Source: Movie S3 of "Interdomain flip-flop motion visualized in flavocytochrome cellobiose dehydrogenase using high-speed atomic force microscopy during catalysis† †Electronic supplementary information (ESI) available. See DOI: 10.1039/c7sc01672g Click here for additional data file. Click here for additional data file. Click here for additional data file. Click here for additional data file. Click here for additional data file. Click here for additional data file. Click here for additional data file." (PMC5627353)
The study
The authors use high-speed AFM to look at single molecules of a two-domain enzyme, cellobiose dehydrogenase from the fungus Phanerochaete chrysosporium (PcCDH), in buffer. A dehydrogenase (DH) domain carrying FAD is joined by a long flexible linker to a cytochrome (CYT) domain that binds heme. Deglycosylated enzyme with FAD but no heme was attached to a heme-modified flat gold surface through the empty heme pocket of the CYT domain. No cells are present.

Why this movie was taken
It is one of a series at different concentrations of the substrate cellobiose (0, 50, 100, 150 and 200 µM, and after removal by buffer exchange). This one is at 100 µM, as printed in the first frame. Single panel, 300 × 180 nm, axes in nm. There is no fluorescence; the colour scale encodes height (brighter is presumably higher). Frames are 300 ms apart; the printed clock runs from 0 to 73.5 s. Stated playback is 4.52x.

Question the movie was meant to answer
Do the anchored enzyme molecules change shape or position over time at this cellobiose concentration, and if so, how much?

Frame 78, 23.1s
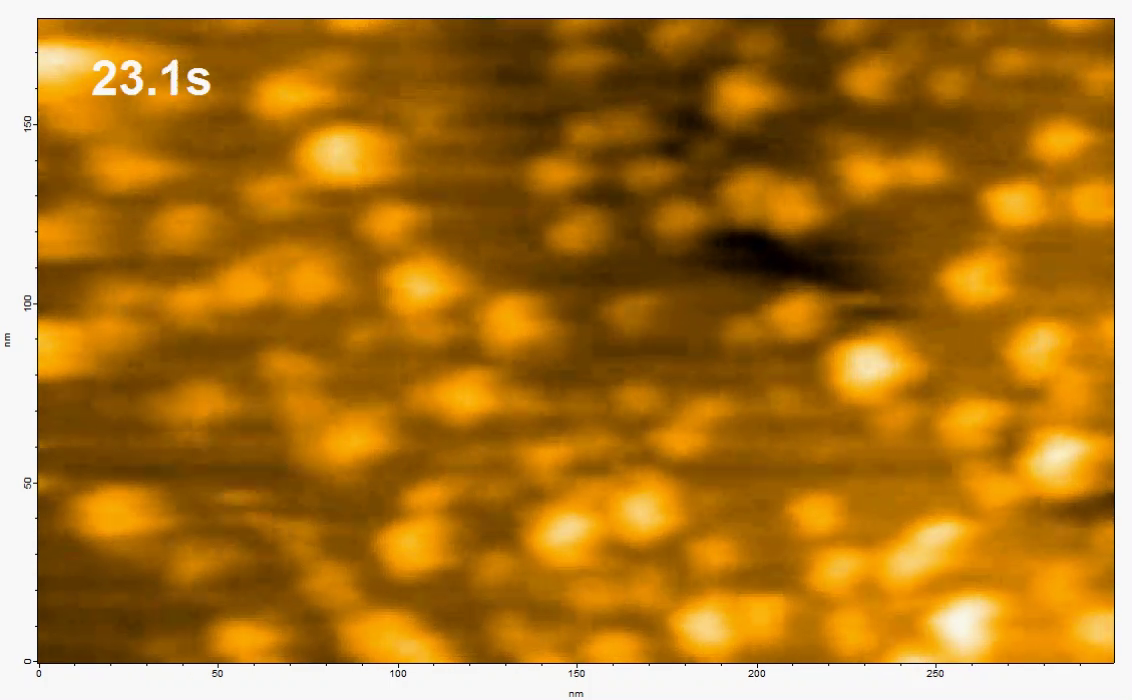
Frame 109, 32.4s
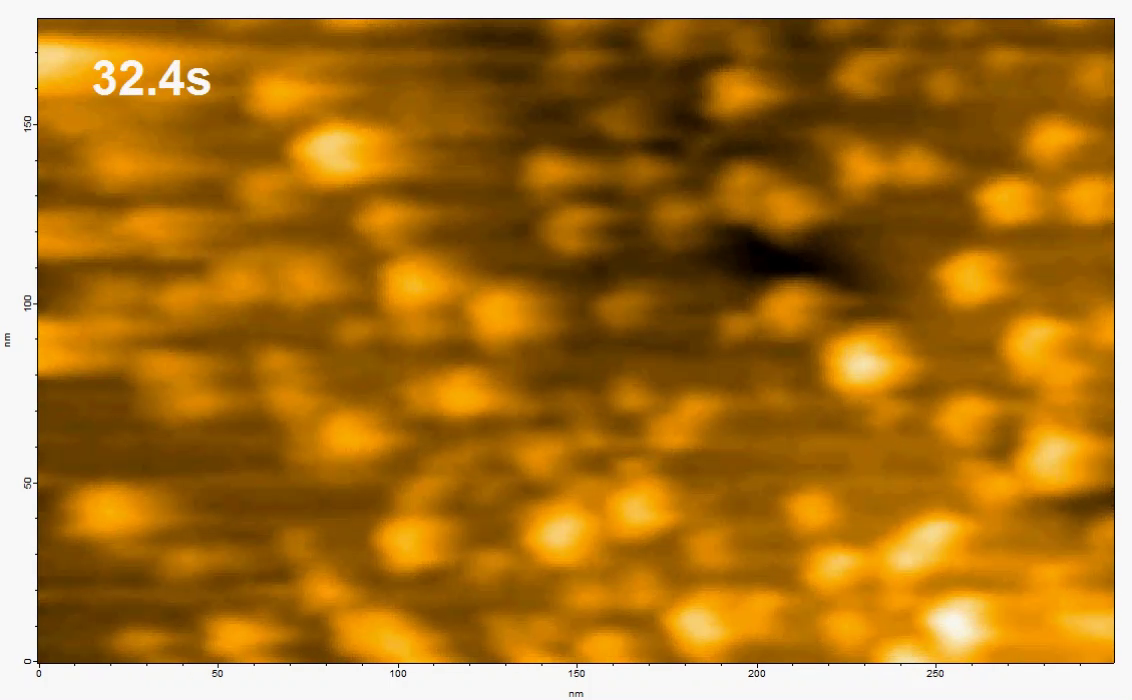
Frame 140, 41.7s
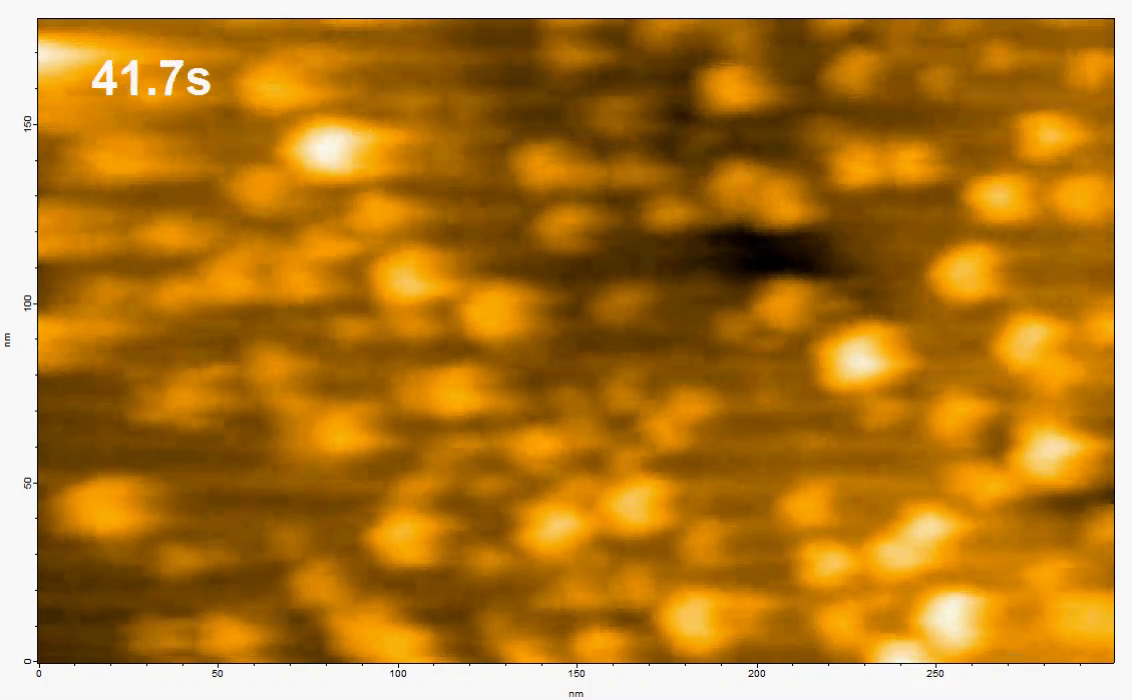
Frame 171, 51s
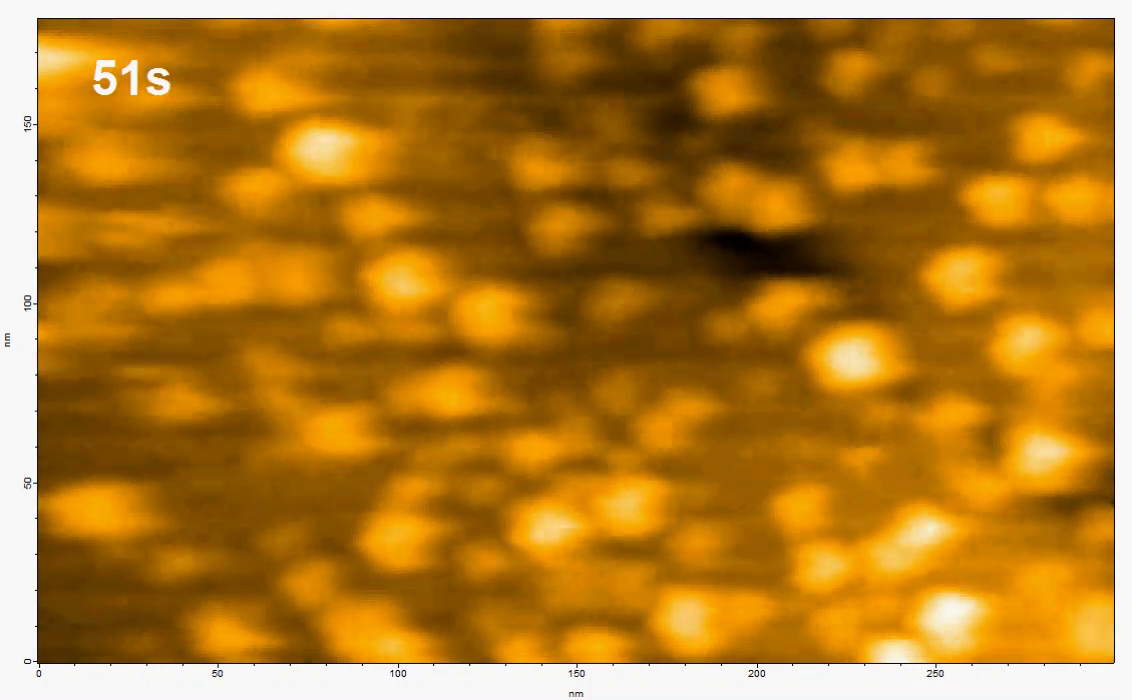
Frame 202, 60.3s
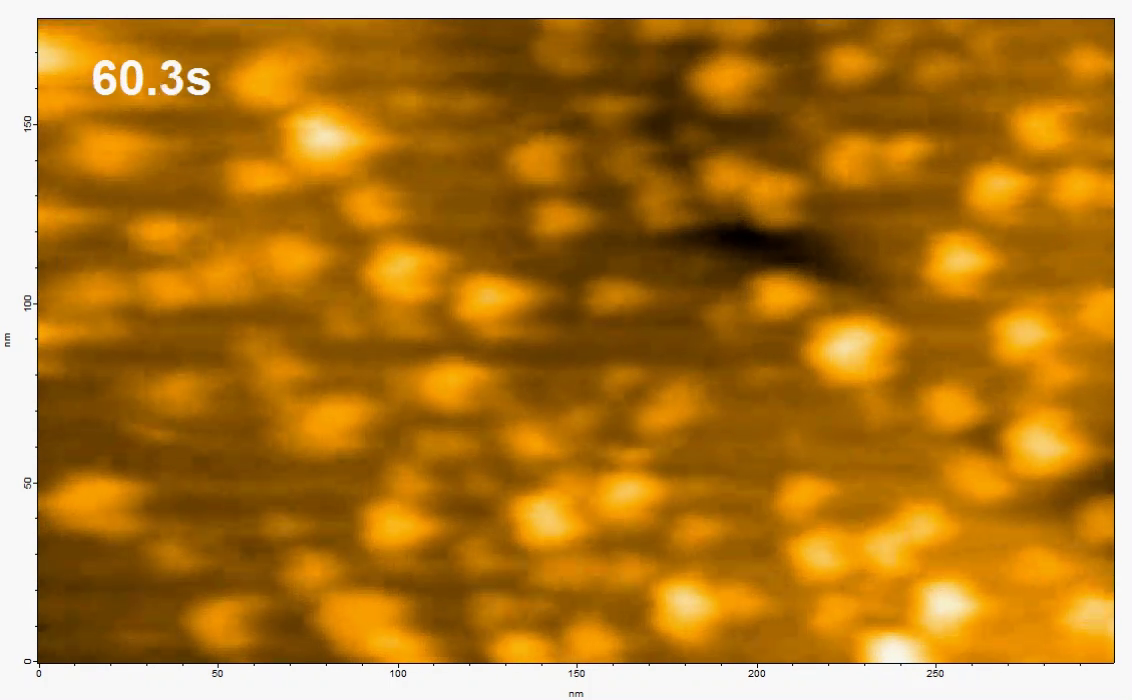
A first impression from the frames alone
One anchored molecule reaches to several sides of a site that never empties. Frames: the site stays occupied while the shape cycles between compact, ragged and two-lobed. Two lobes about 10-12 nm apart appear at 32.4 s, and the upper one is lost by 35.4 s. Streaks lie above and to the left at 51 s and below and to the left at 60.3 s. The molecule ends elongated again at 73.5 s. Inference: a persistent foot with excursions of similar length in different directions is what a DH domain on a flexible linker around heme-held CYT would produce. It is harder to explain by one loose enzyme. A second mobile enzyme or tip pushing is not excluded.

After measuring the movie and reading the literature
Anchored enzyme spot flickers around a fixed centre
One enzyme spot stays put on the surface while a smaller part appears briefly on different sides of it, mostly 8 to 17 nm away, a kind of motion the source paper already reports, although a second loose enzyme is not ruled out.

No control in these movies can show that the moving part is tethered, and the one internal test, whether the foot drops when the lobe is out, did not support it. The rest should be read with that in mind.

The observation itself is right. After correction for drift and a row ripple, the spot stays bright in all 172 frames from 75 to 246 (minimum contrast 110, background SD 7.5). An upper-left lobe is present over most of frames 103-110, with maxima 12-13 nm apart at frame 109. Streaks above-left (171) and below-left (172-173, 202) and the final elongation are all there.

The reader proposed mapping the excursions. Of 96 events, 88 lie 7-17 nm from the foot. They are uneven: 64 above, 26 below, 6 level. The outer limit is well tested only below the foot, where 22 of 26 are within 16.2 nm and median-strength test lobes are still found at 23 nm; above, detection fades from 20 nm. The inner hole is a blind zone. By one criterion the target passes in 40 of 172 frames and four other molecules in 0, 0, 0 and 1; an empty spot passes in 7. The motion is therefore more than general scan noise, but some tip streaking is likely.

Across movies, frequent movers number 0 of 35, 0 of 39, about 1 of 38, 14 of 33 and 19 of 34 at 0, 50, 100, 150 and 200 µM, and 0 of 48 after washout. The target is below that cut (17 of 100 frames), and total transient area after washout is above that at 100 µM, so reversal is not perfect.

The best reading is the source paper's own: anchored CYT, mobile DH, drawn in Fig. 2 and quantified in Fig. 3 and Fig. S11. I give it about 60%. A second loose enzyme, about 30%, would also give a ring near 10 nm, an undimmed foot and added volume, and the site did hold two steady bodies 12 nm apart until about 18 s.

A caution for this movie: a rolling ripple near 55 Hz shifts rows by about 0.7 nm, so small 'compact or ragged' changes should not be trusted.

What remains beyond the paper is one radius estimate for one uncircled molecule. Low novelty.

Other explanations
1. Second, loosely held enzyme or fragment hopping around the first (about 30%). For: two steady bodies 12 nm apart for the first 18 s; undimmed foot and raised volume; touching globules imaged with a 4 nm tip would also sit roughly 8-12 nm apart (inference), so the ring does not separate this from a tether. Against: few events beyond 17 nm in the open lower half (4 of 26) and return to the same foot for about 50 s. The concentration trend does not exclude it: substrate or repeated scanning could loosen whole enzymes.

2. Tip dragging or feedback streaks (about 10% as sole cause, likely a contributor). For: median streak 3 nm high, 9 nm wide; 7 of 172 frames pass at a nominally empty spot. Against: 90 of 96 centroids lie more than 3 nm above or below the foot rather than along the fast axis, though streaks level with the foot are harder to detect; four other molecules pass in 0-1 of 172 frames. Tip force was not tested.

3. Row ripple, 16-17 cycles per frame, near 55 Hz if 300 ms is all image time. Real: shifts rows by 0.68 nm SD, rolls the flanks of molecules, and its 11 nm period is close to the lobe spacing. It cannot make the large lobes: events survive its removal, with peaks of 91-150 units (10th-90th percentile) against row SD 12.5. Removal is incomplete on the tall neighbour (SD 30.2 to 22.7).

4. Spot not an enzyme: bare heme/gold also shows spots about 3 nm high. Movie heights of this low spot were not calibrated, so this is untested.

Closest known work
Nearest: PMC5627353 (source, opened, read in full). Same motion, movie series and explanation. Left as new: an excursion-radius estimate for one uncircled molecule and its two-body start.
PMC4507011 (opened, passages): closed, partly closed and open CDH by crystal and SAXS; ensembles, other species, no single molecule over time.
PMC10278072 (opened, passages): linker lengths and simulated CYT-DH distances; no AFM of this kind in the passages read.
PMC7731963 (opened, passages): HS-AFM of two-domain APOBEC3G switching between globule and dumbbell, domain distance 4.4-5.1 nm; same kind of observation, other protein, shorter distance.
PMC10726044, PMC10357501 and PMC4676925 were seen as search results only.

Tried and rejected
- Drift, repeated frames, saturation: none explains it in this movie (no repeats, 0.05% saturated, alignment jitter about 0.2 nm).
- Flank flicker as evidence: rejected; another molecule's flank rolls with the ripple, and correction lowers its SD from 24.2 to 13.4.
- Ring shape as proof of a tether: rejected; inner hole blind, upper outer edge weakly tested, touching globules fit too.
- Foot dimming: tested, did not support domain departure.
- First-report wording that the target represents the counted mobile molecules at 100 µM: withdrawn; it fails the 30% criterion (17 of 100).
- Ripple as cause of the dose curve: not claimed. Banding is strong at 50-200 µM and weak at 0 µM and washout, but lateral jitter in the chosen stretches is similar throughout (0.53-1.03 nm), and 50 µM has strong banding with 0 of 39 mobile molecules.
- The 200 µM stretch drifts up to about 16 nm, so its fraction is approximate. A check failed on a software argument and was rerun.

